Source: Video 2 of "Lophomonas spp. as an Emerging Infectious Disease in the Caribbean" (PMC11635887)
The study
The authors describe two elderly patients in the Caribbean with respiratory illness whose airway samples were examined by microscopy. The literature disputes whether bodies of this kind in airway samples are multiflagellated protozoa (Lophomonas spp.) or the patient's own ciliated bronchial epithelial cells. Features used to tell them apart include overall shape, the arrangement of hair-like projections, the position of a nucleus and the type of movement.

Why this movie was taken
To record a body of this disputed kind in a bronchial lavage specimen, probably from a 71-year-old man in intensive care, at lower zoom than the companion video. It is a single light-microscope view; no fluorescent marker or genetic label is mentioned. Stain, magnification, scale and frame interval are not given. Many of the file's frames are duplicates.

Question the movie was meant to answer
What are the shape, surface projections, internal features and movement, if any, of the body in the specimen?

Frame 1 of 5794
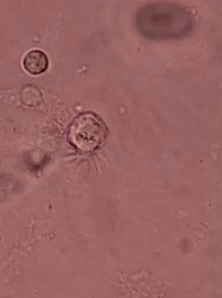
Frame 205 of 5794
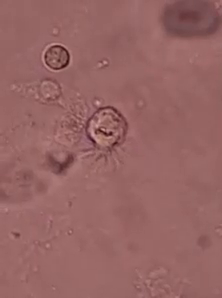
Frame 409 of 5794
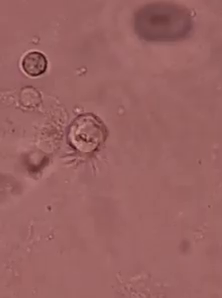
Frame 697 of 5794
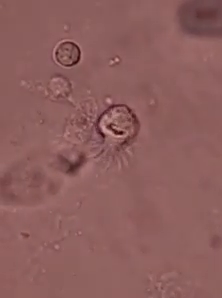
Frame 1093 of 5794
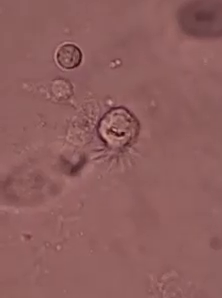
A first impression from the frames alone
The neighbouring remnant has the layout of a columnar airway cell: beaded tail, round nucleus-like body, broad granular end against the tufted cell. Seen: a tapering row of small beads leaves the paler body on the side opposite the granular material (166, 1765, 2161, 5029). The notes mention the strand and arc but never this tail. Tail, paler body, arc or strand, and granular material form one roughly linear unit that widens toward the tufted cell. Established: detached columnar bronchial cells often have a thin basal tail, a round nucleus and wider apical cytoplasm. Inference: the remnant could be a degenerating columnar epithelial cell still touching the tufted cell. That would be indirect evidence that the tufted cell was shed from the same epithelium. A dying leukocyte or macrophage with beaded protrusions, or mucus strung between unrelated bodies, would look similar. Focus makes the tail and arc clearer early in the clip.

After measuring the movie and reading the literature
A wrecked cell may lie beside the tufted body
Next to the disputed tufted body in one lung-wash film lies a pale, bent chain made of a beaded tail, a round body and a grainy patch; it could be one dying airway lining cell, but the film cannot show that the parts are one cell or what kind.

What cannot be tested comes first. Whether one membrane encloses the remnant, whether its round body holds DNA, and which lineage it belongs to cannot be read from one unstained view. The only runnable test of unity did not help: texture thresholds that join tail, body and patch also join the tufted cell, a separate bead and a blurred V.

What is seen, in one remnant of one specimen, is an ordered set of parts beside the tufted body: a beaded tapering tail, a rimmed round body, a strand and faint arc, and a granular patch against the tufted cell's rim. It appears in three of three registered averages and in the paper's Figure 4, unlabelled. Its texture is well above empty background.

Two parts of the first account need correction. The repeated sightings are one clip looped about fourteen times. And the chain is not roughly linear: 3 degrees from tail to body, 58 from body to patch, and 108 along the patch. It does get broader toward the tufted cell, unevenly. The parts share a focal layer, but so does an isolated dot. Only the link between body and strand stands alone at stricter thresholds, in two of three views.

By inference, a bent, degenerating columnar airway cell is still the single likeliest reading, at about 40%, because the order of tail, nucleus-sized body and broad granular end fits. A chance grouping of a pale cell or bare nucleus with a separate lysed patch is almost as likely, about 35%. In the Case 1 field, seen in both other movies, granular patches lie alone, one with a filament, and none of the other movies repeats the full layout (0 of 2). No cilia or terminal bar was seen on the broad end.

The further step, that the tufted cell was shed from the same epithelium, is not supported. Lavage mixes cell types, and contact can be chance.

The nearest paper opened already captions a columnar ciliated cell near a supposed protozoan in lavage; others discuss epithelial look-alikes. What is left as new is only the description of this one remnant, which the source text never mentions. The other figures are radiographs.

One by-product is firm: Figure 4, labelled Case 2, is this field, so the movie is almost certainly Video 3 and not Video 2.

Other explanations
1. Unrelated pieces lying together (bare nucleus or pale cell with a beaded process, plus a separate lysed granular patch): about 35%. For: patch outline, bend, splitting and failed unity control, solitary granular patches in Case 1. Against: a strand leaves the body toward the patch in all three averages.
2. Dying macrophage or neutrophil with beaded blebs or spilled granules: about 15%. For: body size equals the neighbouring round cell. Against: ordered layout and length.
3. Mucus strand holding unrelated bodies: about 8%. For: beads, threads. Against: arc and strand border a smooth area.
4. Compression or looping artefact: under 2%. Against: seen in 3 of 3 averages and the published still.

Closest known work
Nearest: PMC3996290 (opened at keyword passages): Figure 1a is captioned as a round flagellated body in lavage with a columnar ciliated epithelial cell at the top. Same: epithelial cell near a disputed body in a wet mount. Differs: intact ciliated cell, not a tailed remnant in contact. Left as new: only the description of this one remnant.
PMC4077114 (opened): ciliary tufts and cytoplasmic remnants with cilia can be confused with protozoa; gives Lophomonas as 20-60 micrometres. No adjacent remnant used as evidence.
PMC9159891 (opened at keyword passages): Lophomonas resembles normal or degenerated bronchial epithelial cells. PCR study; no such layout.
PMC11635887 (opened): same field in Figure 4, remnant undescribed.
The Mewara critique and Li and Gao 2016 are cited in these papers but were not found by search and not read.

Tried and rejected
Connectivity: first run spoiled by bright features in the background region; redone with clean regions; then the negative control joined unrelated objects at the same thresholds, so it is withdrawn as evidence of unity. Line probe for the strand: 9.4 at 60 degrees, but 8.8 on the tail side and 12.9-21.6 toward the round cell, so not specific. Shared depth: an isolated dot shares it. Movement inside the remnant: SD/gradient 0.39-0.64, static controls 0.49-0.55, tuft 1.72, but flat background also 1.76, so a weak test; raw SD is 2.4-3.2 in the remnant, 6.5 in the tuft, and 5.5-8.2 in the static controls, so raw SD alone does not isolate movement. Drift of the round cell relative to the remnant may be depth parallax or flow; not resolved.

